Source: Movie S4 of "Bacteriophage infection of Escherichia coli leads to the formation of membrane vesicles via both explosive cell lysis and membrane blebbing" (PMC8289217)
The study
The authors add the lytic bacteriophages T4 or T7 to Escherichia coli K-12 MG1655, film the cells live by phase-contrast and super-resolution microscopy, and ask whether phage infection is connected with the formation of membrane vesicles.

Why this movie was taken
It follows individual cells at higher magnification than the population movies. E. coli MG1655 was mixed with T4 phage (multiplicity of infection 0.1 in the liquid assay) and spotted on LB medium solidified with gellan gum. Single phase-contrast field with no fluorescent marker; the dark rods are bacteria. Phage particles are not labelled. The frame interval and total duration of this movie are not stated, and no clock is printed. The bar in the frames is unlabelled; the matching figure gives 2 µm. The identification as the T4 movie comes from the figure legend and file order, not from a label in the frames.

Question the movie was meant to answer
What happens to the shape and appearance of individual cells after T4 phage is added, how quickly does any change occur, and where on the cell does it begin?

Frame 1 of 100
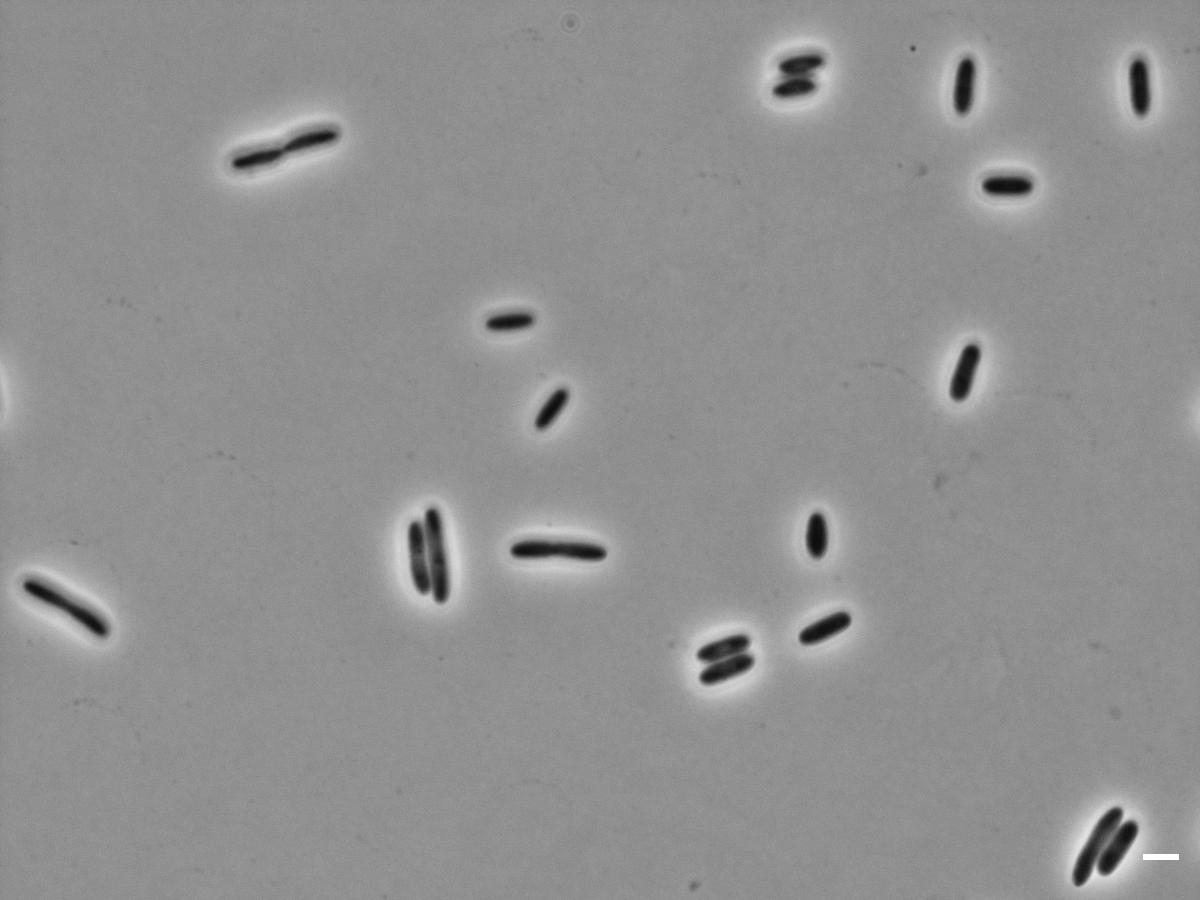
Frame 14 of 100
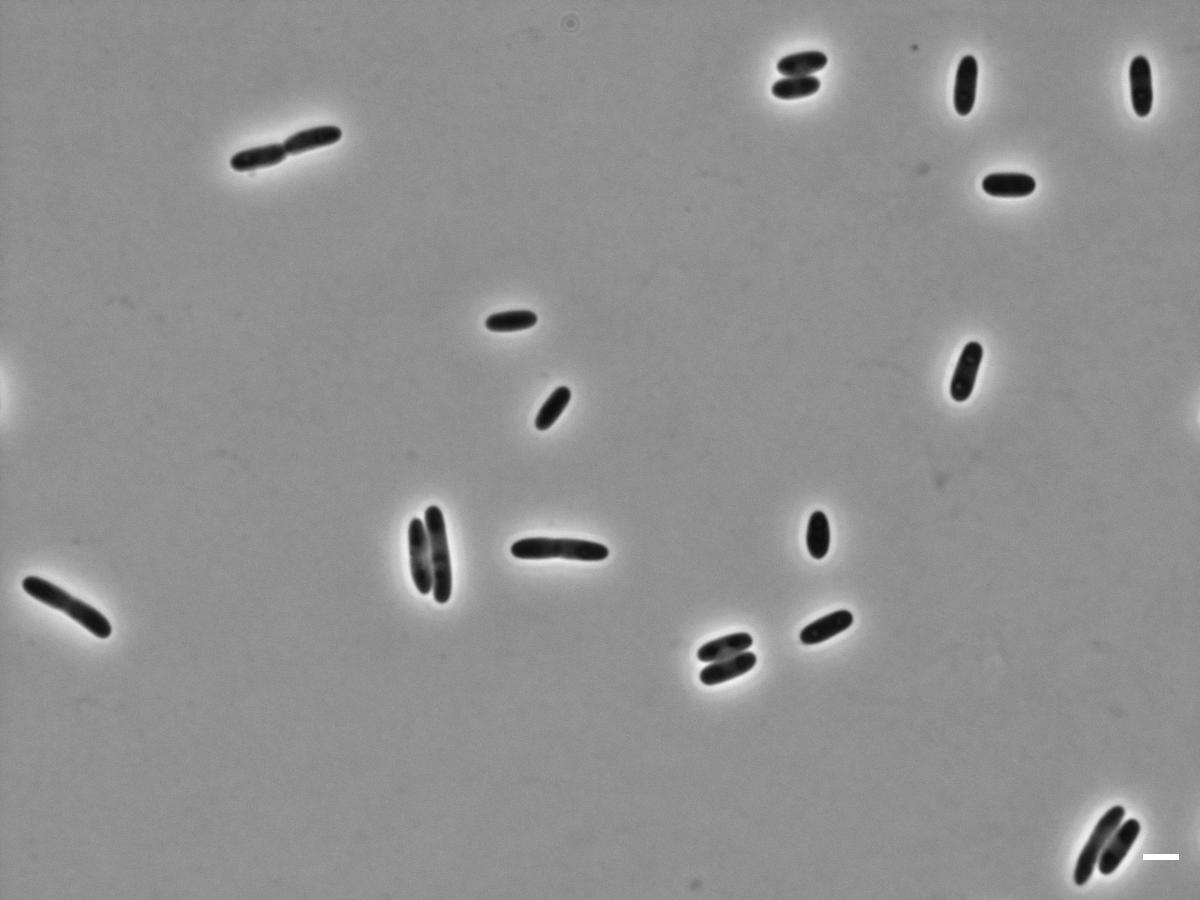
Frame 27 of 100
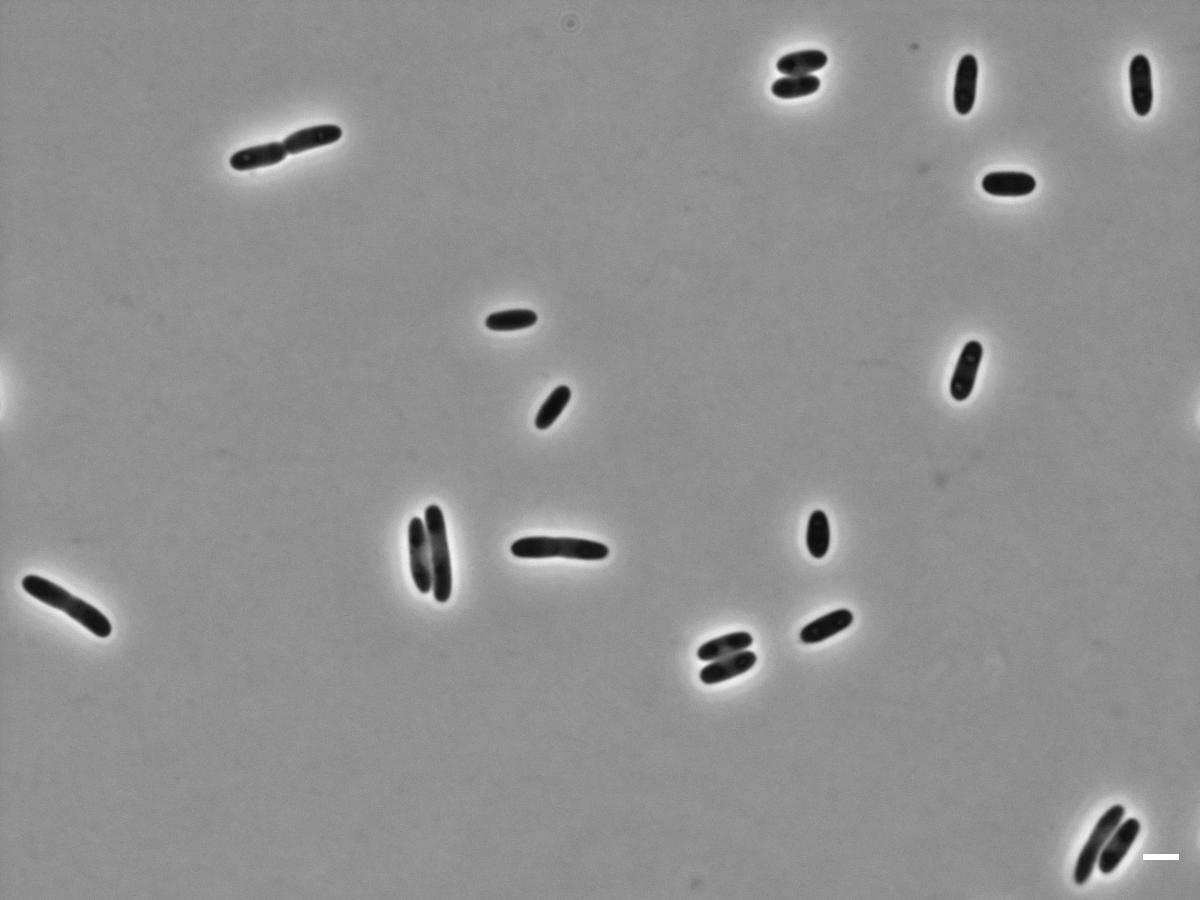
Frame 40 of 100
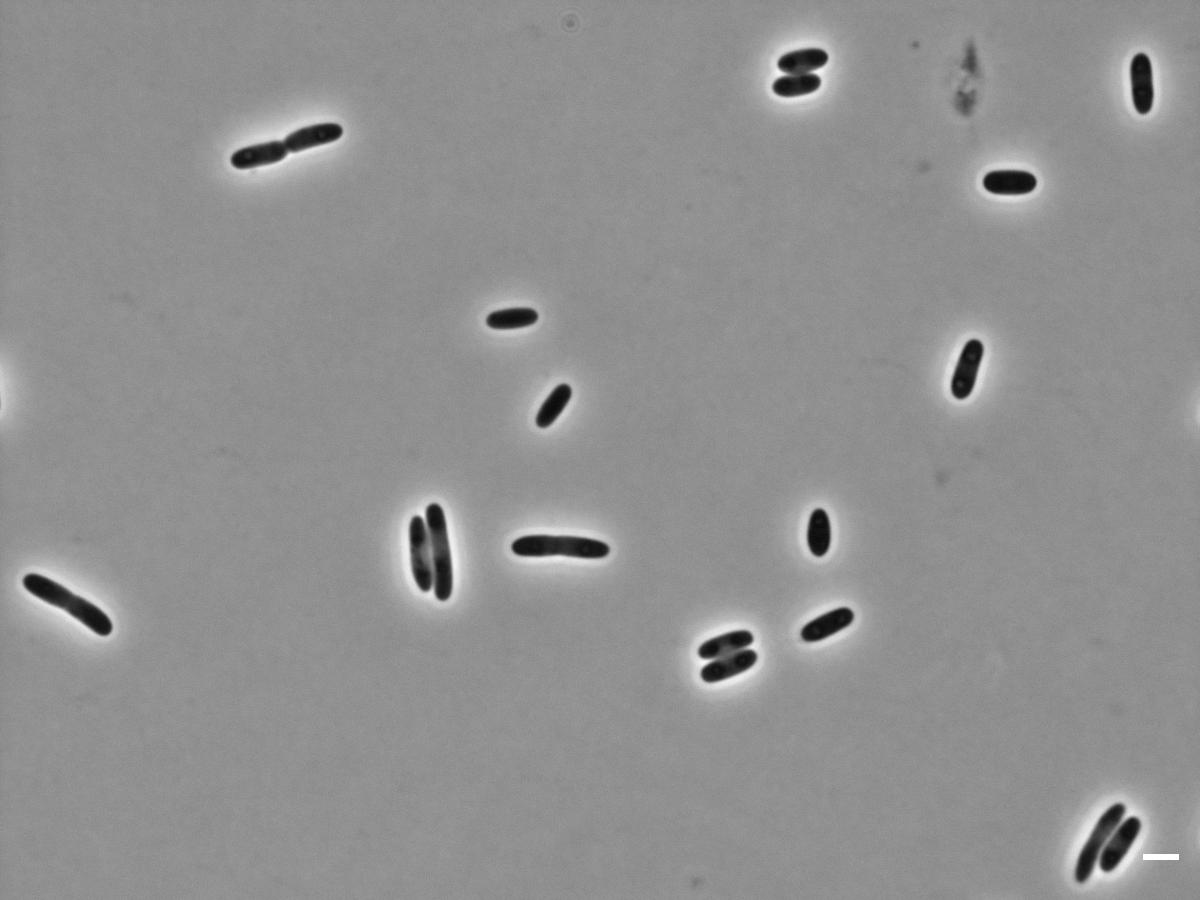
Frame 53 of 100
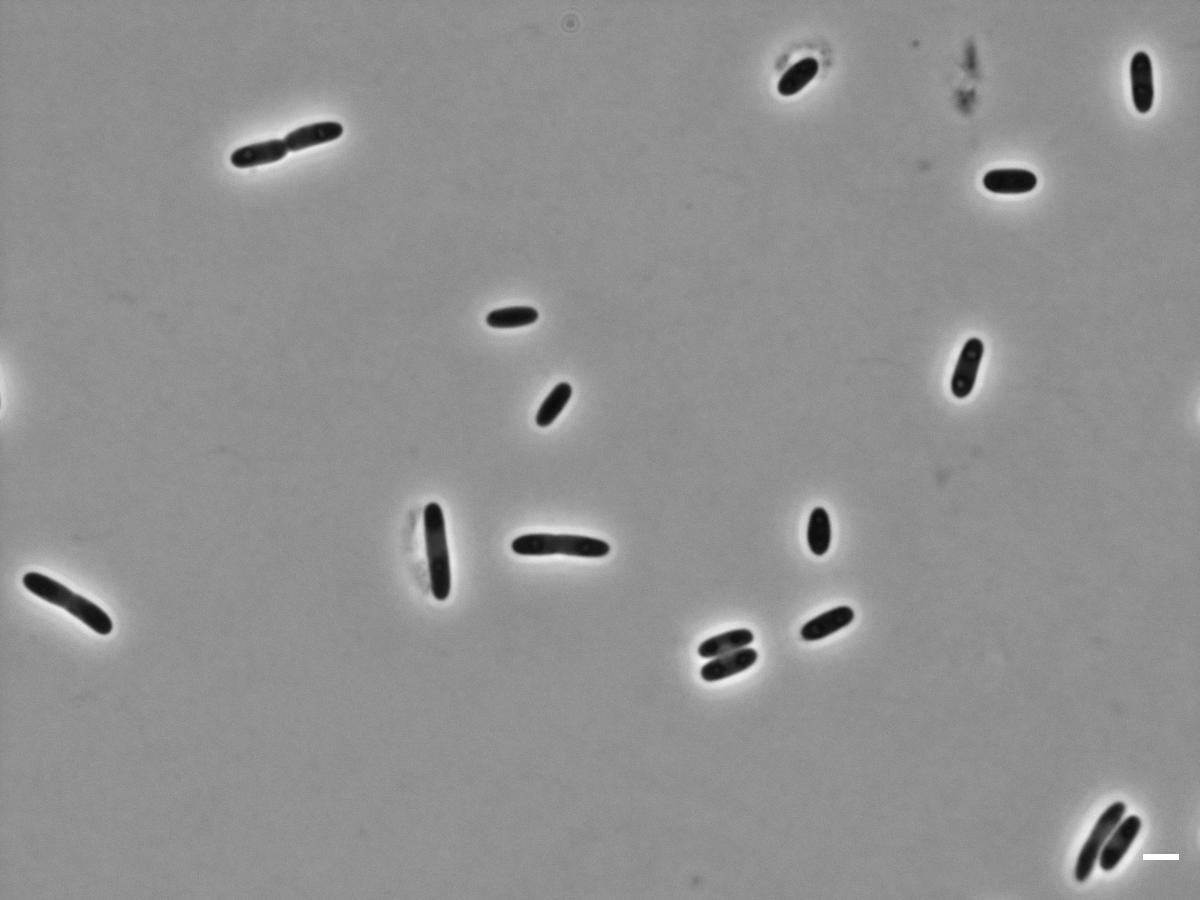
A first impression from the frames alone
The whole field stops growing, although only about half the cells lyse. Seen: survivors such as the long horizontal rod and the two small central rods change length by no more than about 1 to 2 percent over 100 frames, and no cell divides. Background and earlier notes: nominal multiplicity is 0.1, and cells in the companion population movie without lysis grow from the first minutes. Established: T4 needs tens of minutes from infection to lysis in good conditions, long enough for uninfected cells in rich medium to grow visibly. If the cells were infected near the start, survivors should have grown. Inference: either nearly all cells are infected and some are lysis-inhibited, or phage was added long before filming and the movie is short, or these cells were not growing for another reason. A less ordinary possibility is growth arrest caused by adsorbed phage or lysis products without productive infection.

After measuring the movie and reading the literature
Phage-treated bacteria barely grow before bursting
In a movie inferred to last about eight minutes, 8 of the 9 bacteria that stay whole could be measured and all grew about 3 percent or less, probably because most cells were already infected with T4 when filming began, although infection itself was never labelled.

What cannot be tested comes first: infection is unlabelled, and no buffer control was filmed at this magnification. The lack of growth is seen; its cause is inferred.

Eleven of 20 cells burst in this T4 movie and nine stay whole. Six isolated survivors lengthen by 0.5-2.0 %, two touching ones by 1.2-3.2 %, and the ninth could not be measured the same way. Five cells that later burst average 0.95 +/- 1.8 %. The method recovers artificial growth of 5 % or 15 %, although a cruder measure gave slightly negative values.

The missing clock can be inferred by eye. Two cells of this field appear in Fig. 2, and panels 5 s apart look like consecutive frames, so the movie lasts about 8.25 minutes. Buffer-treated cells gain 13-16 % in area in that time.

The T4 population movie agrees. Its 104 tracked cells reach an area ratio of 1.03 at 6-8 min, against 1.13 for 178 buffer cells, and 87 of 104 fall below the control's lower quartile. The T7 movie is similar for 131 of 157 cells, though 31 of 157 reach a 20 % gain at some point before lysis.

Bursting of only half the cells is mostly about when filming stops: the T4 population movie loses 55-59 % in its steepest eight minutes, and 46-48 of the 57-65 cells intact at 20 minutes are lost by 60.

My reading, at 75 %, is that most cells were infected before filming and T4 had shut down host growth, as is known to happen within 1-3 min. Some survivors may be lysis-inhibited, also classic for T4, but eight minutes cannot show it.

Several results count against a complete version. Seventeen of 104 T4 cells grew within the upper three quarters of the control range early on, four of 104 passed 20 % in some window, and cells that burst at 20-35 min had grown slightly more than those bursting at 14-20 min (rho 0.27, p 0.02, n 76), although there is no trend across all 101. Some cells may therefore have been infected later. The stated multiplicity of 0.1, or about 0.01 from the volumes in Methods (my arithmetic), also cannot infect most cells in one round; that remains unexplained.

Arrest of uninfected bystanders is unnecessary, because growth is already low before most lysis in the population movie. It is unexcluded only for the minority that neither grows nor bursts. The paper reports control growth and plots lysis, but in what I read and viewed (Figs 1, 2 and 4) it does not measure growth in phage-treated cells.

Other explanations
1. Lysis inhibition holds some survivors (about 30 % that it contributes; compatible with the above). For: 14 of 104 S1 cells stay dark to 60 min and 0 of 14 grows >20 %. Against: their late areas are degraded by focus, and 8 min here cannot separate delayed from not-yet-due.
2. Movie too short (<5 %): the inferred 8.25 min, or even 4 min, would show control growth; 5 % synthetic change is recovered. Depends on the inferred interval.
3. Non-phage arrest: cold stage, lag or poor pad (about 12 %). For: no buffer control at this magnification, temperature of S4 not stated. Against: S1 repeats the arrest; S3 grows from the first minutes; 11 of 20 cells complete lysis.
4. Uninfected bystanders arrested by adsorbed phage or lysate (about 4 %). Against: S1 is already nearly flat by 12-14 min (group medians 0.97-1.01), with 0-12 % of tracked cells lysed by 15 min depending on threshold. Not excluded for the minority that neither grows nor lyses, nor for effects before filming.
5. Measurement artefact (<3 %): edge method plus synthetic growth; early control cells by the same S1 pipeline do grow.

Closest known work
PMC6071114 (opened, passages), nearest: T4 takeover review; host replication, transcription, translation of host mRNA and cell division strongly inhibited within 1-3 min. Same arrest; it is not a single-cell length measurement, and it notes lipid synthesis continues for a time.
PMC6832632 (opened, passages): T-even lysis inhibition; latent period roughly 20-25 min, secondary adsorption delays lysis for hours; turbidity rise after phage is not significant division. Bulk cultures.
PMC10746221 (opened, search words had no match; otherwise abstract only): bacteria growing persistently under T7.
PMC13196028 (abstract only): lysis speeds survivors' growth.
PMC10714956 (abstract only): T5 protein blocks division.
Left as new: only the per-cell numbers for these movies, and the mismatch with the stated dose.

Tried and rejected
Half-maximum lengths drifted with focus; replaced by steepest edges with a focus covariate and synthetic growth. First S1 tracking failed on a library argument. Late S1 area ratios below 1 are contaminated by focus and threshold loss and are not read as shrinkage. My earlier statement that no S1 cell grew by 20 % held only for the last minutes before lysis; a peak-window test finds 4 of 104, so it is withdrawn. 'Nearly all infected' is narrowed to 'most'. No obvious pre-existing ghosts in this field by contrast stretch, only faint specks and threads. Searches found no direct precedent for bystander arrest by lysate.

